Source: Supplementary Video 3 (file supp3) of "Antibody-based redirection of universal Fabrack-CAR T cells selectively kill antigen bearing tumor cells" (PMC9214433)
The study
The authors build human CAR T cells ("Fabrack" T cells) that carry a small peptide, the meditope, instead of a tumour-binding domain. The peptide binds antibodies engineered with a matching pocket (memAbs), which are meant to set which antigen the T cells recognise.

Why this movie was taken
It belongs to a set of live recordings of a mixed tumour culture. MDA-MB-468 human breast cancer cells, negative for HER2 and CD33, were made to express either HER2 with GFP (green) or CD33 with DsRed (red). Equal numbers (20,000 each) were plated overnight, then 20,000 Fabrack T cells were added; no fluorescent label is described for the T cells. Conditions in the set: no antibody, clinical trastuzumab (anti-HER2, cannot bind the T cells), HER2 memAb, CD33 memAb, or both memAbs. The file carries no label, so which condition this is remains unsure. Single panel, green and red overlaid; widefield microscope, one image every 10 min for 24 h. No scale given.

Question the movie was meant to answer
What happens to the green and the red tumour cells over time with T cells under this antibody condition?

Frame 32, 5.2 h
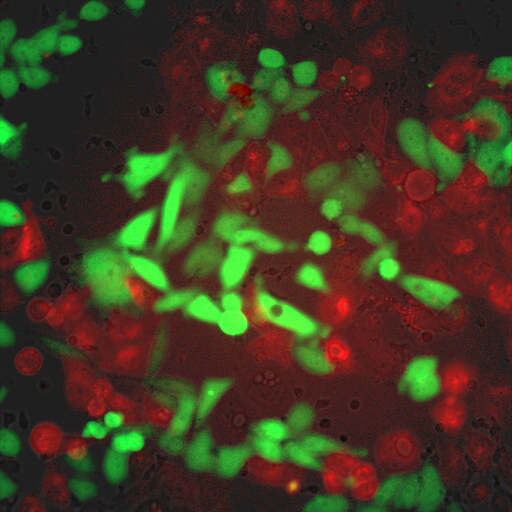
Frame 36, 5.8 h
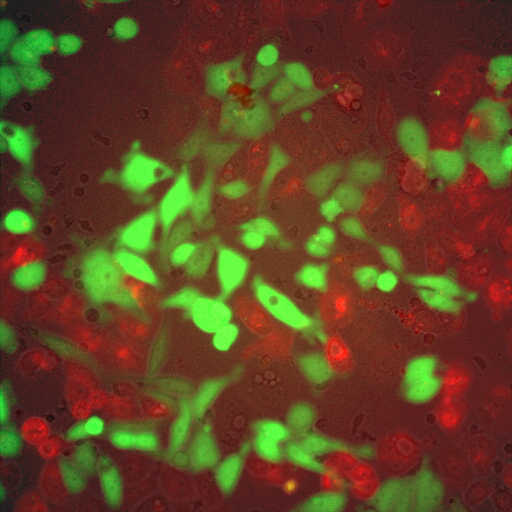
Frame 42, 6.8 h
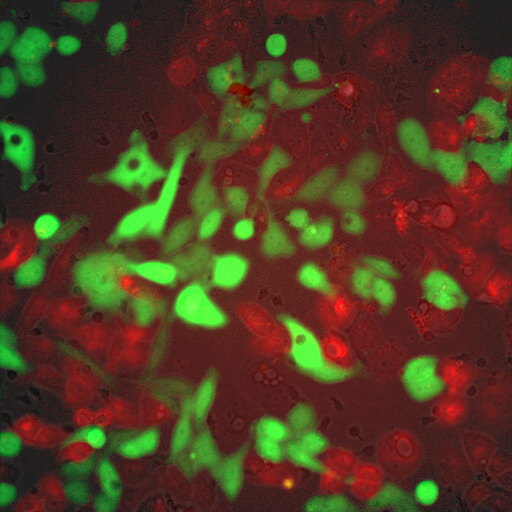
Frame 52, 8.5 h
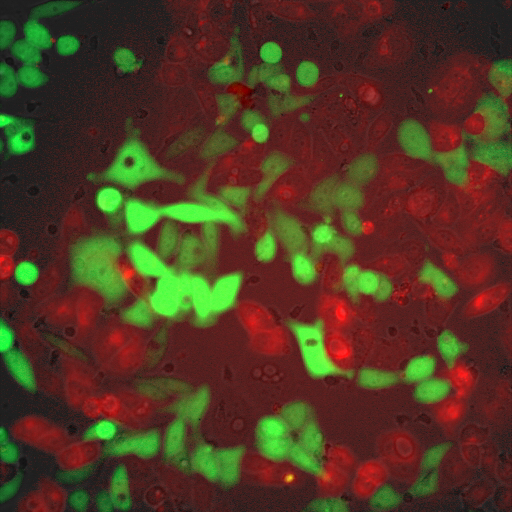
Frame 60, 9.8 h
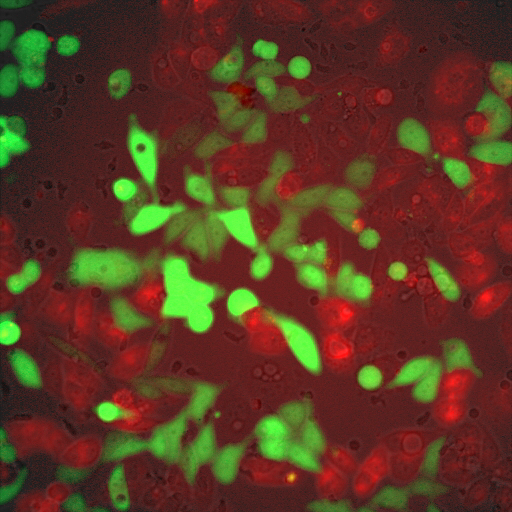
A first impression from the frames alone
A dark disc seems to enter a HER2 cell from its edge and then stays inside for hours. Seen: the cell shows no clear disc at 5.2 h, a dark slit at 5.3 h, a round disc against one edge at 5.8 h and a central disc by 6.2 h. The disc stays sharp while the host changes shape and crawls until about 13 h. It is about the size of the small round unlabelled cells nearby. Inference: this sequence suits a cell, possibly a T cell, burrowing in or being engulfed, and suits a vacuole formed by membrane closure (macropinosome) almost as well. Cell-in-cell entry without host death would be an unplanned T cell-tumour interaction, and could remove T cells from the assay if no CAR bridge is needed.

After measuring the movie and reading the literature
Tumour cell keeps a possible swallowed T cell
In one breast cancer cell, in what is very probably a control culture where the antibody could not link T cells to tumour cells, a small unlabelled body, possibly a T cell, appeared to move about, rounded up, darkened and shrank, and a matching body was still present in one daughter after that cell divided, about 18 hours in all.

The tests that would settle this cannot be run on these files: no T-cell label, membrane marker or z-stack exists, and no movie in the set lacks T cells. What follows rests on one host followed in full.

The disc is real. The bright HER2-GFP cell has none up to frame 30. In frames 31-37 a dark unlabelled shape appears in a new place and form each time: notch, T-like cell on the left edge, slit, ragged patch, round body at the right edge, two lobes at upper left. From frame 38 a round disc keeps its place in the host. This looks like a restless body that then rounds up, though at 10 min per frame more than one body is possible.

Transmitted light, after removing the GFP leak, gives evidence both ways. In frames 33-44 the body is only 3 to 5 units darker than background, outside the range of free T cells (median about -9). From frame 46 it enters that range and reaches -9.4 at frame 52. Later readings are mostly -7 to -12, with some paler ones. Simulated compression does not produce such darkness. Two discs in the CD33-memAb movie stay pale with a dark rim, as vacuoles should, but only one reading there is sound. Meanwhile our disc shrinks from about 11 px to 9 and about 6; free T cells measure about 8.4 px.

The story runs past the reported end. The host rounds up at frame 81 and divides. A disc is in one daughter at frame 88 and followed to frame 145, about 18 h after entry. That it is the same disc is inferred.

All 3 hosts followed in this movie show the grey-to-dark change, one of them weakly; entry was resolved in 1. The no-antibody movie has one weak case, also pale at first. The two movies in which HER2 cells are attacked have none lasting 1 h, but hosts die there.

I hold T-cell entry and condensation in a surviving host at about 55%. A vacuole that condenses is the main rival, at about 25%, because the body started pale.

Fig 5C matches this movie to the trastuzumab control, so if a T cell entered, no antibody bridge was available. The paper does not mention it. The nearest opened paper, PMC3824662, shows CD4+ and CD8+ T cells condensing inside MCF7 cells. Left as new are the CAR T setting, the cell line and one apparent passage through host division.

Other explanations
1. Fluid vacuole or macropinosome whose content condenses, about 25%. For: pale at frames 33-44, round, shrinking as macropinosomes do; pale-to-dark also in the supp2 host and two other hosts here. Against: ragged moving shapes beforehand; becomes as dark as T cells, whereas the two supp5 discs stay pale with a rim (one valid reading, +4.0; the rest by eye).
2. Engulfed dying cell or debris, about 14%. For: dense sphere late, and engulfed leukocytes are often dying ones (PMC8325834). Against: the entering body changes shape and moves, if it is one body.
3. T cell merely under or over the host, about 5% for the lasting disc; likely for some transient notches (frames 31, 32, 42), and possible for the moving body of frames 33-37, with the disc then a separate event. Against for the disc: travels with the host for hours and is present in a daughter after division.
4. Engulfed CD33-DsRed cell, about 1%: no red excess in the disc.
5. Display or compression artefact: unlikely.

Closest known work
Nearest, opened: PMC3824662. Primary CD4+ and CD8+ T cells inside MCF7 breast cancer cells die by granzyme-B-linked apoptosis with condensation ('emperitosis'), no CAR needed. Same: killer lymphocyte in a living breast tumour cell, condensation, host survival. Differs: labelled cells, MCF7, many events; mine is unlabelled, MDA-MB-468, CAR T culture. Left as new: this setting, and a disc persisting through host division (1 event); I saw no host division in the passages read.
PMC8325834 (opened): leukocyte uptake by BEAS-2B, SBLF-9, BxPC3, ICNI, 1-8%, linked to dying leukocytes; counts at set times.
PMC8534218 (opened): review of emperipolesis, enclysis, and melanoma cells eating CD8+ T cells.
PMC5505699 (abstract only): mitosis-driven entosis, homotypic.
Searches for CAR T cells inside tumour cells, MDA-MB-468 cell-in-cell, and host division with an inner lymphocyte gave no direct match; only open titles and abstracts are covered.

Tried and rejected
Dark-spot tracking lost the disc in fast moves, so hand seeds with a sector fit were used. A first fit locked on to gaps outside the host in most frames from 80 on; those values are not used. The hole detector recovered the known disc (frames 37-53, 60-68), but several tracks are gaps between packed cells or pale vacuoles (main 194,432; supp2 frames 137-144; supp5), so it gives no rate. Most supp5 readings had no usable background, so that contrast is mainly by eye. A fourth bright host (main, frames about 29-45) could not be measured. Tracking every free T cell into the host was not done; at 10 min per frame cells move too far to link safely.

